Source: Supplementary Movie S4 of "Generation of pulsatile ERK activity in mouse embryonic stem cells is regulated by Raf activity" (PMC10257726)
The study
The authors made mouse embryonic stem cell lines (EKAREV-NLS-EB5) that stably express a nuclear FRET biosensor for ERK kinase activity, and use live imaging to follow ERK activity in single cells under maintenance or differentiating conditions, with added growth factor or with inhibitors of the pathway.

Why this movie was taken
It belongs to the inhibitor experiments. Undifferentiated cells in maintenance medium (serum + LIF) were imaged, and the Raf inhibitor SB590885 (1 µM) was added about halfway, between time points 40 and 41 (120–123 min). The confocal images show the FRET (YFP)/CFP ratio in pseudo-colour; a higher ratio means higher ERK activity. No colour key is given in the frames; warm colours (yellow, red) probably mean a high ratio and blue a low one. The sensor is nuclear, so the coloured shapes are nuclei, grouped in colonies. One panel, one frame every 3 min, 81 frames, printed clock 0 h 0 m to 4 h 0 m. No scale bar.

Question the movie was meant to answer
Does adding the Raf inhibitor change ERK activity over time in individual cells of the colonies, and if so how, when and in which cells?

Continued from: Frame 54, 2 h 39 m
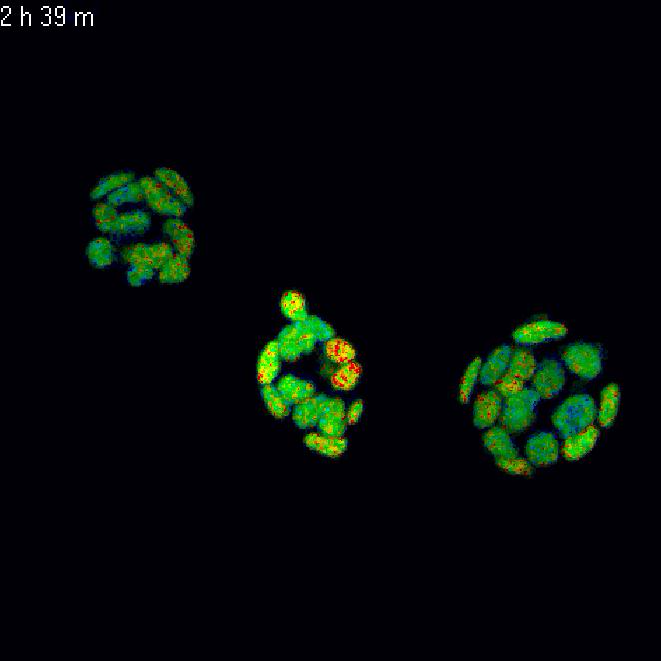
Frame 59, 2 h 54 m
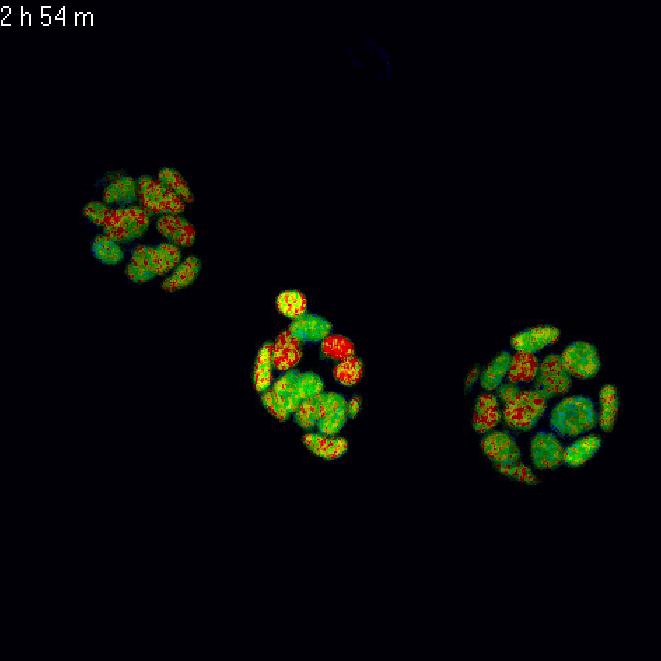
ERK activity now climbs in many cells at once, in all three colonies, 42–54 min after SB590885. This is the opposite of the damping I suggested at 2 h 39 m. In the third colony, which had been mostly low to intermediate, the upper and flank nuclei rise from 2 h 42–45 m, and most others are raised by 2 h 54 m. In the largest colony, a cluster on the side facing the middle colony rises progressively from 2 h 45 m, while several opposite nuclei stay low to intermediate. In the middle colony, the two flank nuclei remain very high and an upper interior nucleus joins them from 2 h 48 m, but the nucleus under the outlying tip cell stays low.

This breadth and persistence exceed the pre-drug pulsing and favour paradoxical activation, with inhibitor-bound Raf probably pairing with active partners downstream of Ras. The uneven response may reflect different Ras activity or feedback. The delay is long for simple drug binding, and focal shift may exaggerate the rise by bringing in new cells.

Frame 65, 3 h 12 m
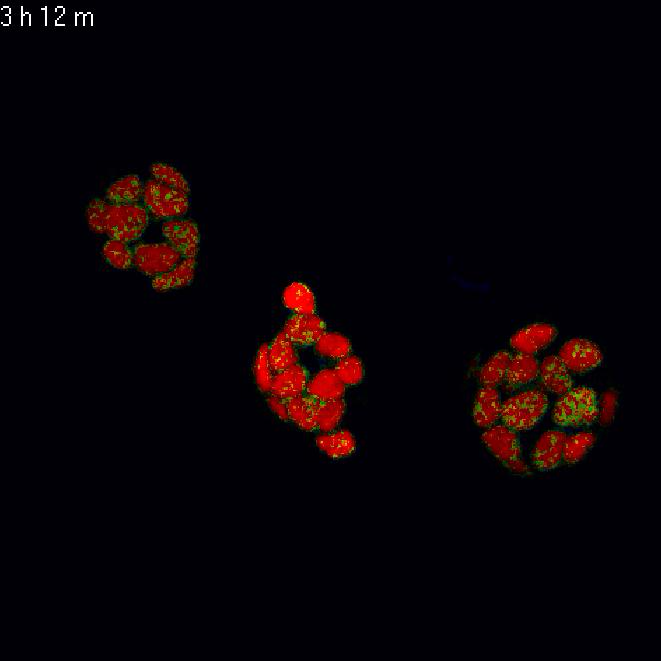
Nearly every cell now drives ERK high almost in step, the opposite of what blocking Raf output should do. From 2 h 54 m to 3 h 0 m the middle colony barely changes and some third-colony nuclei ease, so the earlier gradual climb had stalled. By 3 h 3 m nuclei in all three colonies are rising; by 3 h 6 m most are very high, including the long-low nucleus beneath the middle colony's tip cell, and they stay so through 3 h 12 m. One large nucleus in the largest colony, the lowest there for most of the first three hours, jumps at the same moment but reaches only a mixed, lower ratio. It lags in size rather than timing, perhaps through weaker Ras input or stronger feedback.

Such synchrony suggests a shared stimulus rather than coincident pulses. Paradoxical Raf dimer activation fits, but a sudden onset about an hour after the stated addition is puzzling: effective drug exposure may have come later, or another change in the medium may contribute. The sensor's displayed brightness hardly changes across the onset, which makes a simple detection jump less likely. My 2 h 54 m attribution to the inhibitor was therefore too confident. The sustained plateau means phosphatases and feedback no longer end the activation promptly, although a saturated display could hide remaining pulses.

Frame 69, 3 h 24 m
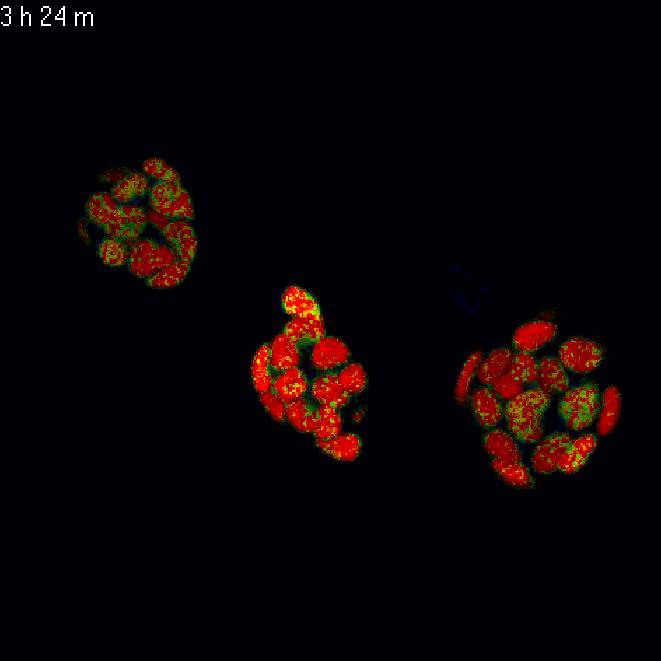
ERK activity holds at a high plateau in nearly every cell from 3 h 12 m to 3 h 24 m, so the shared activation has now lasted at least 18 min, longer than most pre-drug bursts. Raf–MEK input therefore probably still outpaces the phosphatases, as paradoxical Raf activation would predict, though the late onset remains unexplained.

The plateau softens slightly in places. Several third-colony nuclei and the large central nucleus of the largest colony show more intermediate-ratio signal by 3 h 21–24 m, and the middle colony's tip nucleus, very high until 3 h 21 m, becomes mixed at 3 h 24 m. This could be early negative feedback, but the tip cell's drop rests on one frame. The lagging large nucleus in the largest colony stays lower throughout, so its weaker response is persistent rather than merely delayed.

Flat rim nuclei coming into section in the largest colony also read high, probably because focus shifts, suggesting that the activation extends to cells not sampled before.

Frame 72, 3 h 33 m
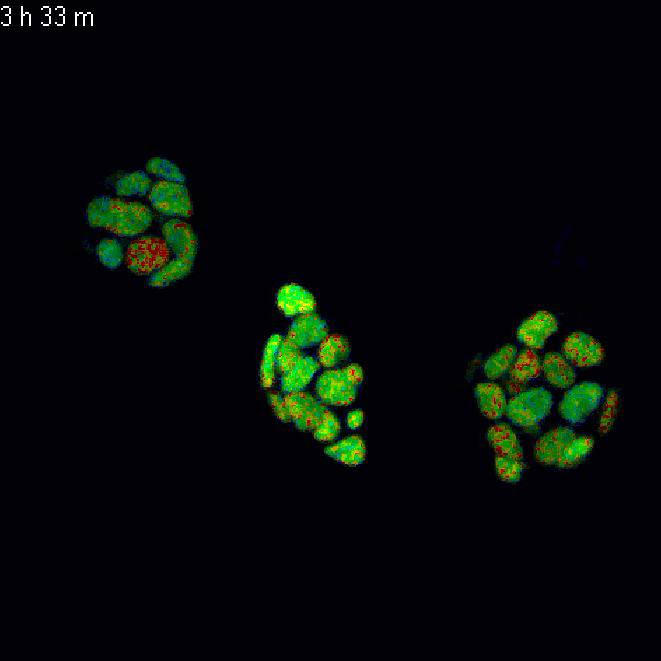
ERK activity now falls across all three colonies, ending a shared plateau of roughly 20 min, so the cells can still switch this activation off. The middle colony's tip nucleus, an elongated flank nucleus, several third-colony cells and the lagging nucleus of the largest colony fall first, by 3 h 27 m. Most others follow by 3 h 30 m, and by 3 h 33 m most nuclei read intermediate to low. One lower interior nucleus in the third colony stays high, as do parts of a few in the largest.

The tip cell's drop at 3 h 24 m was therefore real, and I was too quick to infer that phosphatases and feedback had lost control. ERK feedback onto receptors, Sos or Raf, with MAPK phosphatases, probably ends the activation. Alternatively, rising inhibitor occupancy could block both partners of Raf dimers, or a transient shared stimulus could be fading. The cell-to-cell timing argues against a detection change alone, though one could contribute.

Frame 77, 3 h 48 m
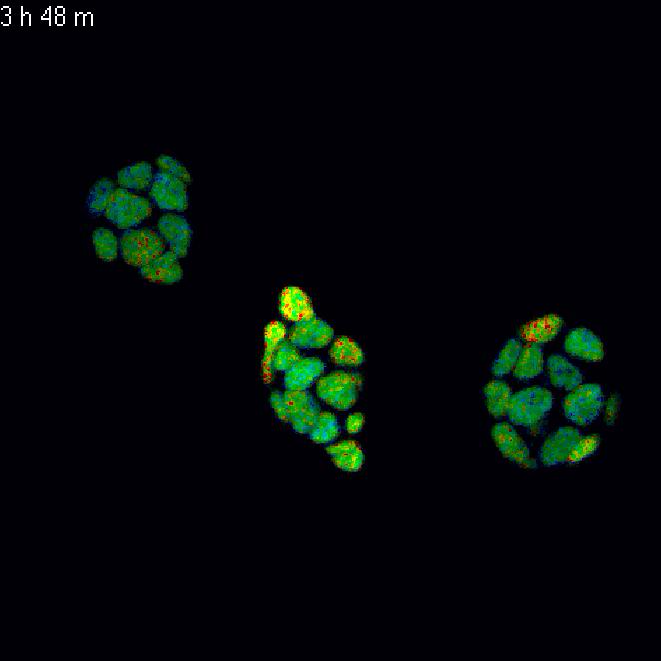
After the shared activation, ERK settles to low or intermediate activity in most cells, and a few then fire again on their own. The third colony's last high interior nucleus declines gradually from 3 h 33 m to about 3 h 42 m, and most nuclei in the largest colony fall by then. Phosphatases probably strip the sensor at different rates, or Raf–MEK input ends at different times.

In the middle colony, the outlying tip nucleus nearer the third colony bottoms at 3 h 36–39 m, then climbs to high by 3 h 48 m. The elongated flank nucleus follows from 3 h 45 m, and the largest colony's upper rim nucleus rises from 3 h 42 m. Their neighbours stay lower, so rising inhibitor occupancy cannot have fully blocked Raf output in these cells; relief of negative feedback is likelier. All three lie at colony edges, perhaps reflecting local ligand or contact, but other rim cells stay quiet. The middle colony's interior now looks quieter than before drug, so partial damping there remains possible.

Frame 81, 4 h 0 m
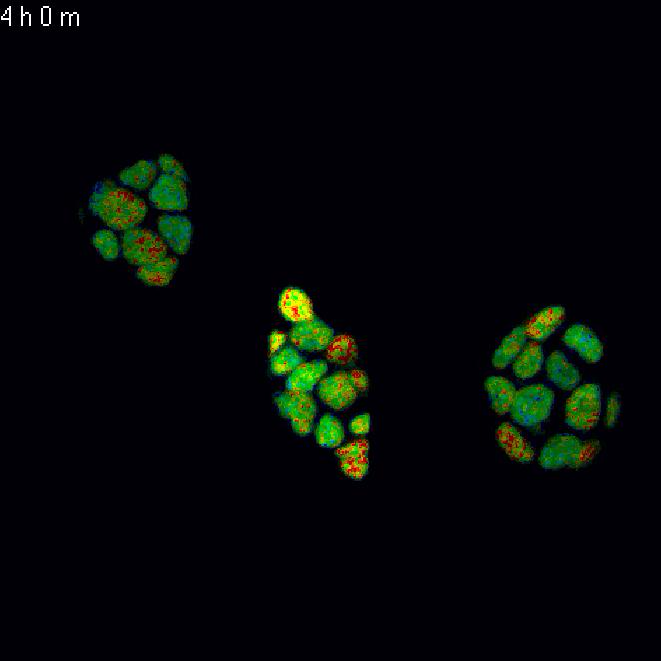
ERK activity rises again broadly as the recording ends, two hours after the stated SB590885 addition, so these cells clearly retain signalling. From 3 h 48 m to 4 h 0 m roughly half of the nuclei that can be followed gain ratio and hardly any lose it, in all three colonies; each ends near or above its pre-drug level. The climb is gradual and uneven, nothing like the synchronous jump an hour earlier, and fits feedback relaxing after the shared activation.

The strongest cells stand out from it. The middle colony's outlying tip nucleus stays very high throughout, and its far-tip nucleus climbs slowly to very high by 4 h 0 m. In the largest colony, a lower rim nucleus rises by 3 h 54 m and stays raised. In the third colony, a large inner nucleus rises from 3 h 54 m, which weakens my link between firing and colony edges.

One middle-colony flank nucleus jumps to a very high ratio at 3 h 51 m, dims and stays so without its sensor spreading. It lies where the upper sister cell was, and that cell divided only about 2 h 20 m earlier, so a new mitosis is unlikely; another ERK burst, or a second cell entering the section, fits better.

Overall, the movie shows no lasting ERK block but a transient, nearly colony-wide activation followed by renewed, uneven signalling. Paradoxical Raf activation with feedback fits, although without a vehicle control the late onset leaves causation unproven.

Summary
These embryonic stem cells keep ERK in a push-pull balance: receptor, Ras, Raf and MEK input phosphorylates the nuclear sensor, while phosphatases and probably negative feedback reverse it. For the first two hours, single cells pulse for several minutes each, with neighbours mostly out of step, and the middle colony stays higher than the other two, though the gap narrows after 1 h 30 m. Four cells probably pass through mitosis: three can be followed, at about 0 h 15 m–0 h 48 m, 0 h 36 m–1 h 33 m and 1 h 30 m–2 h 3 m, and one in the third colony is seen leaving mitosis near 0 h 33 m. In these, the ratio probably partly reports Cdk1. After SB590885, pulsing continues for about 40 min with no uniform change, apart from modest rises in the largest colony and, near 2 h 24 m, in the third. The two sister cells born in the middle colony at 1 h 33 m become and stay very high. ERK then climbs in many cells from 2 h 42 m, pauses, and becomes very high in nearly all by 3 h 6 m. This plateau ends between 3 h 24 m and 3 h 33 m. Most cells are low to intermediate by 3 h 39–48 m, and activity then climbs gradually again in all three colonies to 4 h 0 m.

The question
The movie answers this partly. ERK activity does change after the stated addition, but by rising transiently, not by being blocked. At 2 h 3 m the cells resemble the pulsing baseline; by 2 h 54 m many nuclei in all three colonies are raised, and from 3 h 6 m to 3 h 24 m nearly all are high, with one large nucleus, the lowest before drug, reaching less. Nearly all have fallen by 3 h 33 m, and at 4 h 0 m activity is uneven again. In a companion movie without any visible lasting step, several cells sometimes fire together, but only for 3–6 min and never the whole colony, so this plateau exceeds spontaneous pulsing. Paradoxical Raf activation followed by feedback is my preferred explanation; Raf inhibitors of this type are known to activate wild-type Raf at low doses and block it at higher ones [PMC7924995]. The delay is hard to explain, since in another companion movie most nuclei fall within 3–6 min of 2 h 0 m. Focal drift, display saturation and the lack of a vehicle control leave the cause unproven.

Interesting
First, probable mitotic cells show a high ratio before the sensor spreads and lose it around division. The same happens in the companion movie where all other nuclei have fallen low, so a kinase other than ERK, such as Cdk1, probably phosphorylates the sensor and would contaminate ERK traces. A chromatin marker, a non-phosphorylatable sensor and brief Cdk1 or MEK inhibition would test it.

Second, what is probably one cell in the middle colony fires at 0 h 54 m, 1 h 9 m, 1 h 30 m and 1 h 45 m, so at intervals of 15–21 min. Other mouse embryonic stem cells show intermittent ERK oscillations that need FGF4, with a commonest interval near 8 min [PMC8918804]. Delayed feedback could set such a rhythm; three-dimensional tracking with faster sampling would show whether it is regular.

Third, the sister cells of the delayed mitosis both raise ERK within about 40 min of birth and keep it high. Pulses are known to be commoner early in the cell cycle [PMC8918804], but the drug arrives as they climb and the third colony's new daughters stay low. Following many sister pairs with and without inhibitor would separate cell-cycle, inherited and drug effects. The middle colony's higher level before drug is likewise clear in this movie but unexplained; local FGF4, clonal state or sensor differences remain possible.

